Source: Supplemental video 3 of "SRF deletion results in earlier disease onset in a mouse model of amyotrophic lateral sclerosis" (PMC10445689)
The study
The authors ask what the neuronal activity-stimulated transcription factor SRF does in amyotrophic lateral sclerosis (ALS), using SOD1 G93A mice and cultured cells, with attention to autophagy and protein aggregates.

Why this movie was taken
It belongs to a live-imaging test of aggregates and lysosomes in cultured HEK293 cells. The cells express GFP-tagged Poly-GA, which forms aggregates modelling C9orf72-associated ALS (green), and SRF-VP16ΔMADS, a control protein lacking the DNA-binding MADS box. The companion movie uses constitutively active SRF-VP16. Lysosomes are stained with Lysotracker Deep Red (red); green and red overlap would appear yellow. The grey background is probably the label-free holotomography channel (not stated for this file). Single panel, maximum-intensity z-projections, Nanolive 3D Explorer, 60x. The methods give one frame every 2 min for 1.5 h, matching the 46 frames. No clock or scale bar is visible in the two frames checked.

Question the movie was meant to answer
In control cells, how do the size of the Poly-GA aggregates and their position relative to lysosomes behave over time?

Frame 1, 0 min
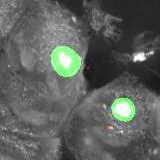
These HEK293 cells are coping with a protein they cannot easily dismantle. Poly-GA, a dipeptide-repeat protein translated from the expanded C9orf72 repeat, self-assembles; in other work it forms densely packed ribbons that trap proteasomes. Cells can route such material through autophagy, in which autophagosomes enclose cargo and fuse with acidic, hydrolase-filled lysosomes, the compartments Lysotracker marks. A micron-scale inclusion is probably too large to engulf whole, so clearance would require fragmentation or piecemeal removal. The control protein SRF-VP16ΔMADS cannot bind SRF target genes through the missing MADS box, so these cells should show the baseline without forced SRF-driven transcription.

At the start, aggregation is already advanced: two neighbouring cells each hold one large, compact, rounded GFP-Poly-GA inclusion, apparently in the cytoplasm beside a smoother region containing nucleolus-like bodies, probably the nucleus. The pale inclusion centres may reflect dense material in the label-free channel or signal saturation, so they do not establish a separate core. Lysotracker signal is sparse: the lower cell has a small reddish spot just outside its inclusion, possibly a lysosome, and neither inclusion shows clear yellow overlap. Lysosomes may therefore lie nearby without extensive contact, although bright GFP could mask weak signal and projection hides depth.

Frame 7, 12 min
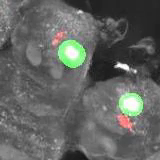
Acidic lysosomes now gather beside both Poly-GA inclusions, so these control cells do bring degradative compartments close to the aggregate. In the lower cell, a Lysotracker cluster is present against the inclusion by 2 min and stays there, separating into two groups around 6-8 min and looking compact again by 10 min. In the upper cell the signal is faint and intermittent until a cluster stands out at 10-12 min. The sparse signal at 0 min therefore understated how many lysosomes lie nearby.

Dynein-driven transport toward the microtubule-organising centre, where large aggregates often collect, could explain this clustering. Dye uptake, acidification or detection near threshold could also make resident lysosomes appear so abruptly.

Proximity has not become visible engulfment: the signals abut without clear overlap. The two inclusions already behave differently. The lower one keeps its size, while the upper outline loses nearly a fifth of its area, most of it before a lysosome cluster is visible there, so lysosomal contact does not obviously cause it. The outline dips further at 10 min and partly recovers by 12 min, so reorientation or depth contributes. Neither sheds visible fragments. The upper inclusion shifts largely with its cell's nucleolus-like bodies, suggesting it is mostly carried by cell movement.

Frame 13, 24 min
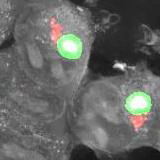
The lysosomes are staying with the Poly-GA inclusions rather than passing by, which suggests a shared cytoplasmic location or physical tethering. In the upper cell, the formerly intermittent Lysotracker cluster persists in every frame and lengthens along the inclusion's flank. In the lower cell, the cluster swings around to a broader contact. Both inclusions shift relative to their nucleolus-like bodies, with the lysosomes following, so whole-cell drift alone does not explain the motion. Local cytoplasmic flow, nuclear rotation or microtubule-based positioning could move the pair together, probably near the microtubule-organising centre.

Contact tightens slightly: a thin overlap appears along the lower inclusion's edge around 22-24 min, with hints at the upper one. Such a narrow rim fits lysosomes pressed against the surface, but projection and blur could also produce it, so it does not show uptake. The upper inclusion keeps losing outline and is now about 30% smaller in area than at the start, while the lower one is slightly larger. Opposite changes in neighbouring cells argue against uniform fading of GFP, but compaction, tilt or real loss remain possible. Neither visibly fragments, so this is not yet evidence of clearance.

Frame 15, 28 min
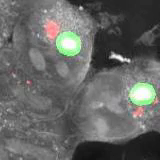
The lysosomes rearrange within minutes while the Poly-GA inclusions barely change, so their association looks like a loose, dynamic neighbourhood rather than progressive engulfment. In the upper cell, the elongated Lysotracker cluster shortens by 26 min and is a compact, rounded group by 28 min, still touching one side of the inclusion. In the lower cell, the broad cluster shrinks to a small group with a narrow gap from the inclusion at 26 min; by 28 min a second patch appears farther around the inclusion. Lysosomes shuttling on microtubules could produce this, as could movement in depth or signal near the detection limit.

The thin overlap along the lower inclusion has gone, so the tighter contact inferred at 24 min was transient or a projection effect. Both inclusions keep essentially the same size and shed no visible fragments. They again move relative to their nucleolus-like bodies with lysosomes staying close, supporting a shared location or loose tethering.

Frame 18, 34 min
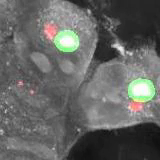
The lysosomes re-form close contact with Poly-GA in the lower cell, supporting repeated docking rather than a one-way path to degradation. Its Lysotracker signal starts in separate patches around the inclusion, draws mainly to one side at 30 min, and forms one compact group against it by 32 min. A thin overlap returns at 34 min. Microtubule transport or tethering could hold them there, though gathering in projection or dimming of the outlying patch would look similar. The rim alone does not show uptake.

In the upper cell, the nucleolus-like bodies, inclusion and lysosome cluster turn slightly in the same direction. Nuclear and cytoplasmic contents may therefore be rotating together, perhaps through the cytoskeleton, so some of the relative movement noted earlier need not reflect transport of the inclusion itself. The lysosomes remain on the same flank.

The upper outline loses about another tenth of its area, partly by flattening, possibly through tilting, and now has about 60% of its starting area. The lower outline gains about a tenth over the same minutes, just as lysosomes press against it. Neither visibly fragments, so contact and size do not change together in a way that would indicate clearance.

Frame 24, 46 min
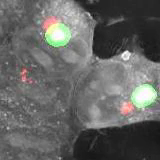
The upper cell now holds its Poly-GA inclusion and lysosomes in their closest sustained contact so far. Overlap starts as a thin edge around 36 min, persists, and widens by 46 min into a crescent across the inclusion's flank. The inclusion shifts toward the Lysotracker cluster, while the lysosomes and nucleolus-like bodies show little matching sideways movement, so the inclusion may be drawn or pushed into the lysosome-rich area. Lysosomes sliding above or below it would give the same crescent in projection, so this is stronger evidence of contact but not of uptake.

In the lower cell, docking stays unstable: the lysosome group splits at 36 min, briefly overlaps the inclusion's edge at 38 min, nearly vanishes at 40 min, then regathers on the inclusion's nuclear side, where it abuts with little overlap. The lower outline narrows by about a seventh, returning to its size at the start, and does so mostly while lysosomal contact is weak. The upper outline stops shrinking just as its overlap grows. Size and contact are therefore out of step in both cells, and neither inclusion sheds visible fragments.

Lysotracker puncta also gather in an adjacent area, probably a neighbouring cell, with no visible inclusion, so lysosome clustering may not require an aggregate.

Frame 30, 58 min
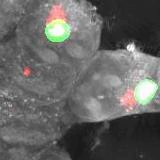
Both cells now keep lysosomes beside Poly-GA throughout the interval, so docking has become more stable, including in the lower cell, where it had been erratic. In the upper cell, the Lysotracker cluster swings to the inclusion's side away from the nucleolus-like bodies and extends into the cytoplasm by 58 min. The overlap crescent moves with it, is broadest at 48 min, when it spans about a quarter of the outline, and then thins, which does not fit advancing engulfment. Transport along microtubules could supply the extra lysosomes, although stronger acidification or better focus would also enlarge the signal.

The upper inclusion's outline swells by about a fifth to 52 min and is back by 56 min, while the lower one does not swell. So large a change, reversed in four minutes, is more likely tilt, depth or display than gain and loss of Poly-GA, and it shows how cautiously size should be read here. In the lower cell, the cluster stays on the nuclear side and broadens by 58 min, still with little overlap. Its inclusion becomes more ovoid, perhaps through rotation or pressure as the cell changes shape. Neither sheds fragments.

In the inclusion-free area, puncta condense beside a probable nucleus, supporting ordinary perinuclear gathering. Their near-disappearance at 54 min and return by 56 min suggests focus or detection changes rather than lysosome loss.

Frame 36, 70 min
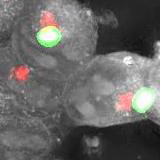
Lysosomal signal strengthens in the lower cell and, more strongly, in the area without an inclusion, so the increase is probably not a specific response to Poly-GA. In the inclusion-free area, the Lysotracker spot expands mostly by 62 min and then persists as a compact cluster with a few outlying puncta. Perinuclear lysosome gathering could explain this, as could continued dye uptake, acidification or better focus. The upper cell's cluster fluctuates without a net rise, so the change is not uniform across the field.

In the lower cell, lysosomes consolidate between the nucleus and the inclusion: a ragged group at 60 min stretches along the inclusion's flank at 62 min, then becomes a denser mass. A thin overlap shows at 66-68 min but is gone by 70 min, so stable docking still does not mean uptake. In the upper cell the cluster narrows, spreads over the inclusion at 68 min and narrows again, while the crescent stays confined to one edge.

The upper inclusion flattens and loses about an eighth of its outline by 62 min, then holds steady at about 56% of its starting area. Tilt, compaction or loss could account for this. The lower inclusion keeps roughly its size, and neither sheds clear fragments. Lysosomal proximity for an hour is thus accompanied by a smaller outline in one cell only, which does not establish clearance.

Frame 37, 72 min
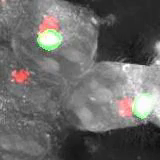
The lower cell pulls in its free margin quickly while its Poly-GA and lysosomes stay together. In two minutes the upper margin draws inward and flattens, leaving fine strands outside that may be retraction fibres. The nucleolus-like bodies, Lysotracker cluster and inclusion shift in the same direction, but the upper cell and the inclusion-free cluster shift that way too, so most of this is movement of the whole field. The margin moves farther than the contents, by about a fifth of an inclusion diameter, which fits local cortical contraction or retraction of the edge. Joint displacement over these two minutes is therefore weak evidence for tethering. A thin overlap rim returns where lysosomes face the lower inclusion, perhaps because the two are pressed together; blur in projection could also produce it.

In the upper cell, the lysosomes stay against the inclusion, but the overlap crescent thins. This weakens the idea of a fixed contact zone from 58 min: the overlap changes with small shifts or tilts. The whiter inclusion centres probably reflect stronger label-free signal or saturation rather than new Poly-GA. Neither inclusion shrinks or fragments, and the lysosome cluster in the inclusion-free area persists.

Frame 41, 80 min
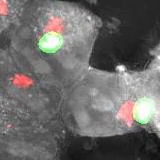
Lysosomes in the lower cell spread along the Poly-GA surface and stay there, making this its steadiest contact so far. The Lysotracker cluster starts as a compact block, widens along the inclusion's flank by 76-78 min, and at 80 min forms a wedge with its broad side on the aggregate. The yellow rim lasts throughout and widens slightly at 80 min. Microtubule transport and adhesion to the surface could explain this, though projection still cannot show uptake.

In the upper cell, the cluster narrows toward one side of the inclusion, then broadens again while keeping only a thin overlap, so its contact remains loose. Neither inclusion shrinks or sheds fragments.

Both cells' free margins flatten or curve inward, consistent with continuing cortical tension, without separating lysosomes from aggregates. The inclusion-free cluster becomes denser and elongated, and Lysotracker signal grows in another cell at the field's edge, again suggesting that clustering does not require Poly-GA.

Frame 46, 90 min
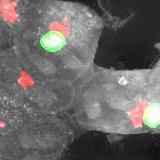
Lysosomes stay pressed against Poly-GA in both control cells to the end, but contact still does not become visible engulfment. In the lower cell, the Lysotracker cluster broadens along the inclusion's nuclear side; the overlap rim widens to a crescent at 82-84 min, then varies, remaining confined to that edge. It looks weaker when the label-free signal is brighter at 86 min, so its variation need not be lysosome movement. Nucleolus-like bodies, lysosomes and inclusion all shift away from the upper cell, consistent with cell migration or stretching carrying them together. This inclusion is partly out of view from about 84 min, so its final size cannot be judged. The upper inclusion keeps the reduced size it reached by about 62 min and sheds no fragments while its lysosomes rearrange along one flank.

A bright body on the lower cell's free margin moves inward after 82 min. It can be followed back to a bright particle that lay outside the cell at the start and has looked rounded or ring-like at the margin since about 44-46 min, so a newly formed surface bleb is unlikely. Cortical flow may be carrying it back over the cell, or the cell may be taking it in; the projection cannot distinguish these.

The inclusion-free cluster persists. The Lysotracker increase noted in the edge cell at 80 min may partly reflect that cell drifting into view.

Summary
Poly-GA forms inclusions too large for simple engulfment, so cells would probably need to break them up or remove them piecemeal, as shown for aggresomes [PMC12059050]. At 0 min, two control HEK293 cells each hold one compact inclusion and show little Lysotracker signal. By 12 min lysosomes cluster beside both, and they mostly stay there, although contact in the lower cell is erratic until about 42 min. Overlap in the upper cell widens to a crescent by 46-48 min and thins by 72 min; in the lower cell a rim persists from about 72 min and varies to the end. Inclusions and lysosomes often keep together as the cells move, suggesting a shared site, perhaps near the microtubule-organising centre, or loose tethering.

The upper inclusion's outline loses about a third of its area by 28 min and about 44% by 62 min, then holds steady to the end. The lower one grows by about a sixth by 22 min and is back near its starting size by 46 min. Neither visibly fragments.

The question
The movie answers this partly. For position, the answer is fairly clear: lysosomes gather beside the aggregates and stay, but overlap is absent (28 min) or confined to an edge (46, 72 and 90 min), covering at most about a quarter of the upper outline, at 48 min. Another movie of the study, Supplemental Video 2, whose construct is not stated in its file, shows Lysotracker surrounding and overlapping a whole aggregate, so the display can show full overlap. Projection cannot separate surface contact from lysosomes lying above or below, or show uptake. For size, the two cells differ. Nearly three quarters of the upper outline's loss comes before 28 min, ahead of the broadest overlap, so lysosomal contact does not obviously drive it. The neighbour's lack of a matching decrease argues against uniform GFP fading, but tilt, compaction or real loss could explain it. The lower inclusion is partly out of view from about 84 min. Two cells, without a matched SRF-VP16 measurement, cannot show an SRF effect.

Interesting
Lysosomes also cluster in an area without a visible inclusion, and signal there strengthens from 46 to 72 min, most sharply at 58-62 min. Perinuclear gathering may therefore be ordinary, or the signal may rise through dye loading, acidification or imaging stress. I am confident of the clustering, not its cause. Image untransfected cells with LAMP1 and a centrosome marker, varying dye time and light dose.

The upper outline shrinks, yet it also swells by about a fifth to 52 min and recovers by 56 min. Such reversals point to tilt or depth, while the lasting loss might be compaction or removal. The pale centres do not decide this: they spread in both inclusions, including the lower one, which does not lastingly shrink, so brighter label-free signal or saturation is likelier than denser Poly-GA. Measure three-dimensional volume and refractive index, with FRAP for mobility.

The cells' free margins become straight or concave by 72-90 min, suggesting cortical tension that may carry inclusion and lysosomes along, although most of the joint shift at 72 min is movement of the whole field. The shape change is clear, tension only probable. Inhibit myosin II or depolymerise microtubules and track both, since actin and SRF signalling are linked in other work.

